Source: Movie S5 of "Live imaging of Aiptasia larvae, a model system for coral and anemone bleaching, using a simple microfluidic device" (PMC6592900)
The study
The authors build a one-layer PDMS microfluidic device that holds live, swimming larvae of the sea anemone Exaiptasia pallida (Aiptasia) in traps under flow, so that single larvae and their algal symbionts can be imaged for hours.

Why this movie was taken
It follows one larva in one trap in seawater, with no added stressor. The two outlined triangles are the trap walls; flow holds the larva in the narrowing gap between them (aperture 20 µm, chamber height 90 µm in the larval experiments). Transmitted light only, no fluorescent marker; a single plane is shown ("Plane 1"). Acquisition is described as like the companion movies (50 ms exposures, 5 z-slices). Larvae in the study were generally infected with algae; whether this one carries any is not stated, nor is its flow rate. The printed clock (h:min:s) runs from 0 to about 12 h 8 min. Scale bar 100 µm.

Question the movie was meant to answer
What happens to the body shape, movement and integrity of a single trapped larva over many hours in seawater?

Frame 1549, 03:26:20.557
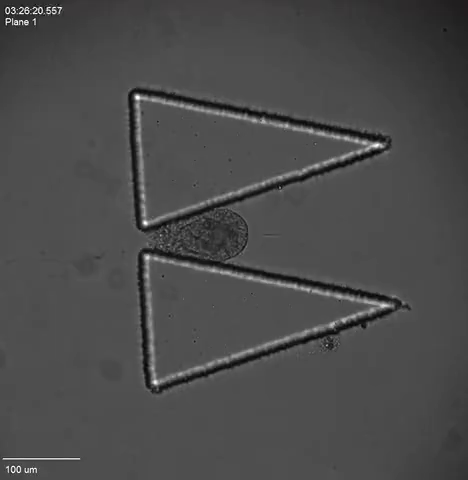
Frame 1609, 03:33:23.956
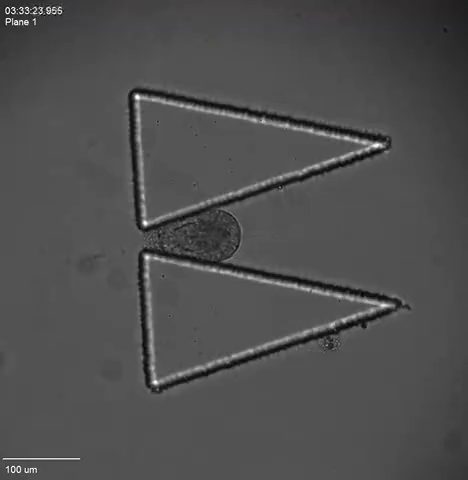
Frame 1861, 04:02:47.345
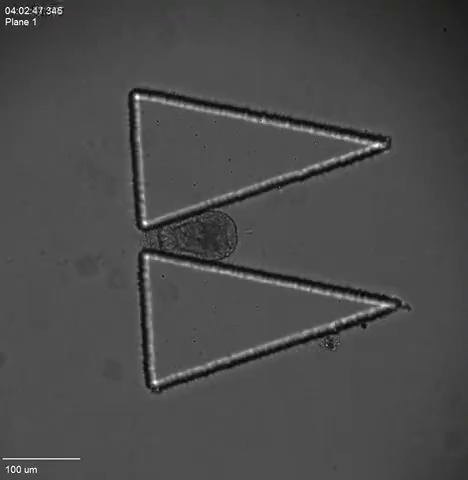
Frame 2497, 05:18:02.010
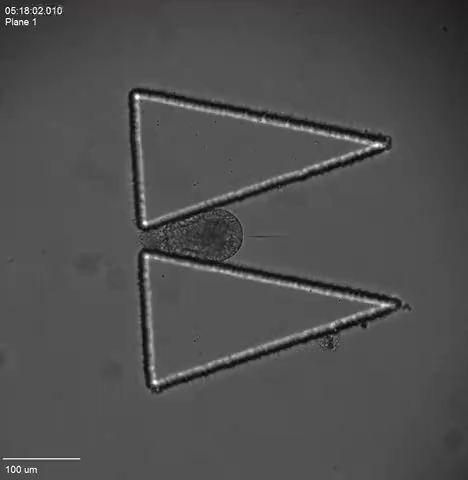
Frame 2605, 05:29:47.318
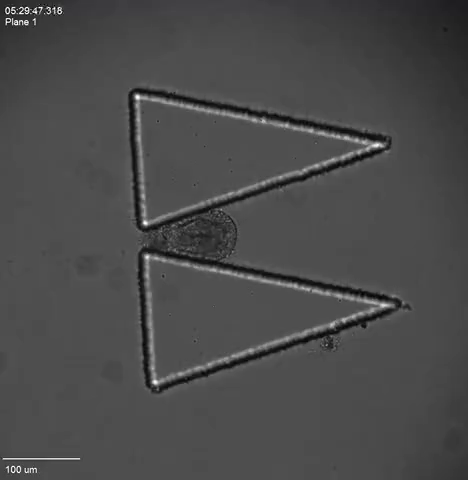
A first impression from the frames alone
The larva may lose its oral end in the trap, so that the dark plug is larval tissue and 'de-mouthing' starts hours before the late bulge. Seen: granular material fills the gap from about 2 h 30 min. It becomes a smooth, dark, tapering plug by about 5 h 30 min to 6 h 30 min while the narrow end recedes from it, and the body lurches away at 7 h 41 min, leaving the plug behind. Inference: with the probable apical tuft upstream, the mouth and pharynx should lie at this end. The plug could therefore be pinched-off or extruded oral tissue rather than only mucus. This is a rival to the notes' choice of the 10 h 32 min bulge as the legend's 'de-mouthing'; the legend's stated order, after loss of viability, argues against it.

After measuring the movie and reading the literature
Material clogs trap gap beside dying larva's mouth
In one dying anemone larva, a dark plug builds up over about five hours in the trap gap against its probable mouth end and is left behind when the body comes free; its slow growth does not look like a mouth breaking off, but unstained images cannot show whether it is mucus, shed cells or both.

The test that would decide this, looking for nuclei or mucus in the plug, cannot be run: one plane, no stain, one larva.

The larva's long ciliary tuft points upstream and its narrow end faces the gap. In Movie S6 algae leave from the gap-facing mouth of another larva held the same way, and in Aiptasia the tuft lies opposite the mouth. So the mouth probably faces the gap, by inference.

The plug is real. Gap brightness is steady for two hours, falls beyond three standard deviations at 3 h 31 min, and keeps falling until just before release. Moving granules come first; later the material is smooth and tapered. Two details need correction. At 2 h 30 min there are only scattered granules. At 7 h 41 min the body shifts by about 12 um and creeps part of the way back; it leaves at about 8 h 27-8 h 32 min.

Did the mouth break off? No neck, lips or tube is seen in the plug. Granules first lie outside a rounded end. Build-up takes five hours. Water that is nearly clear separates plug and body at release, and the plug later loosens into granules and threads. An organ pinched off whole is therefore unlikely.

Slow loss of oral tissue is harder to exclude, and some measurements favour it. From 2 to 6 h the body shortens in step with gap darkening (0.91), though two steady trends will always correlate. The body loses more projected area than the plug holds. The narrow end recedes, by 8-22 um depending on the detector, after half to three quarters of the darkening. My test for a sudden loss of length gave jumps at 5.3-5.5 h that look like tracking error, so it is not clean evidence. I still lean towards exudate with some shed cells. In 1 of 4 other movies opened, S4, a clear strand links a living larva's mouth end to a particle in the gap. No other movie shows a dark plug, but none follows a dying larva for hours.

The paper cites this movie for mouth separation in dying larvae, after loss of viability. A compact dark body emerging at frames 5241-5341 fits that order better, without a marker to prove it. The plug is not mentioned in the passages I read, and Figs 4, 6 and S5-S8 do not show it. Body movement declined before the plug appeared; cause is untested. What is left as new is a plug's time course in one larva.

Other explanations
1) Progressive erosion or squeezing of oral tissue supplies most of the plug: about 28%. For: mouth end probably faces the gap; shortening tracks darkening; the end recedes as the plug grows; mass budget allows it. Against: shrinkage before 6 h is at the upstream edge with no visible neck; area does not fall further during recession; the granular coat is later all round the body.
2) Pinched-off mouth or pharynx as an organ (0 of 1 seen): about 6%. For: orientation, plug left behind. Against: no neck, lips or tube seen in the plug, slow build-up, later loosening. Fig. S8C, another larva, shows structured pieces.
3) Flow-borne debris or microbial growth: about 8%. For: granules and threads, rods visible after 8 h 30. Against: upstream water looks nearly clean before then. Not stained.
The late compact bulge (5241-5341) fits the legend's order for de-mouthing better; inferred, as no tuft or mouth marker remains.

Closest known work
PMC6592900 (source, passages opened) is nearest: the same movie, with mouth separation reported. Left as new: only the time course of the plug in this one larva. PMC4726165 (passages opened): Aiptasia mouth and apical tuft lie at opposite poles, which supports the orientation; death and plugs not covered in passages read. PMC8466926 and PMC10433994 (polyp bail-out, openings only, not opened): stress detachment in colonial adults. Searches gave no closer match.

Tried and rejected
First kymograph used the wrong rows, redone. Drift, lighting and duplicate frames rejected. Second interface detector agrees on recession but not on its size and fails before 5 h. Length-step test came out with jumps at 5.3-5.5 h that look like detector error, so it cannot exclude a step. Spin not measurable at about 70 s sampling. Body area after 8.5 h discarded. S6 gap region overlaps walls, so only its change was used.

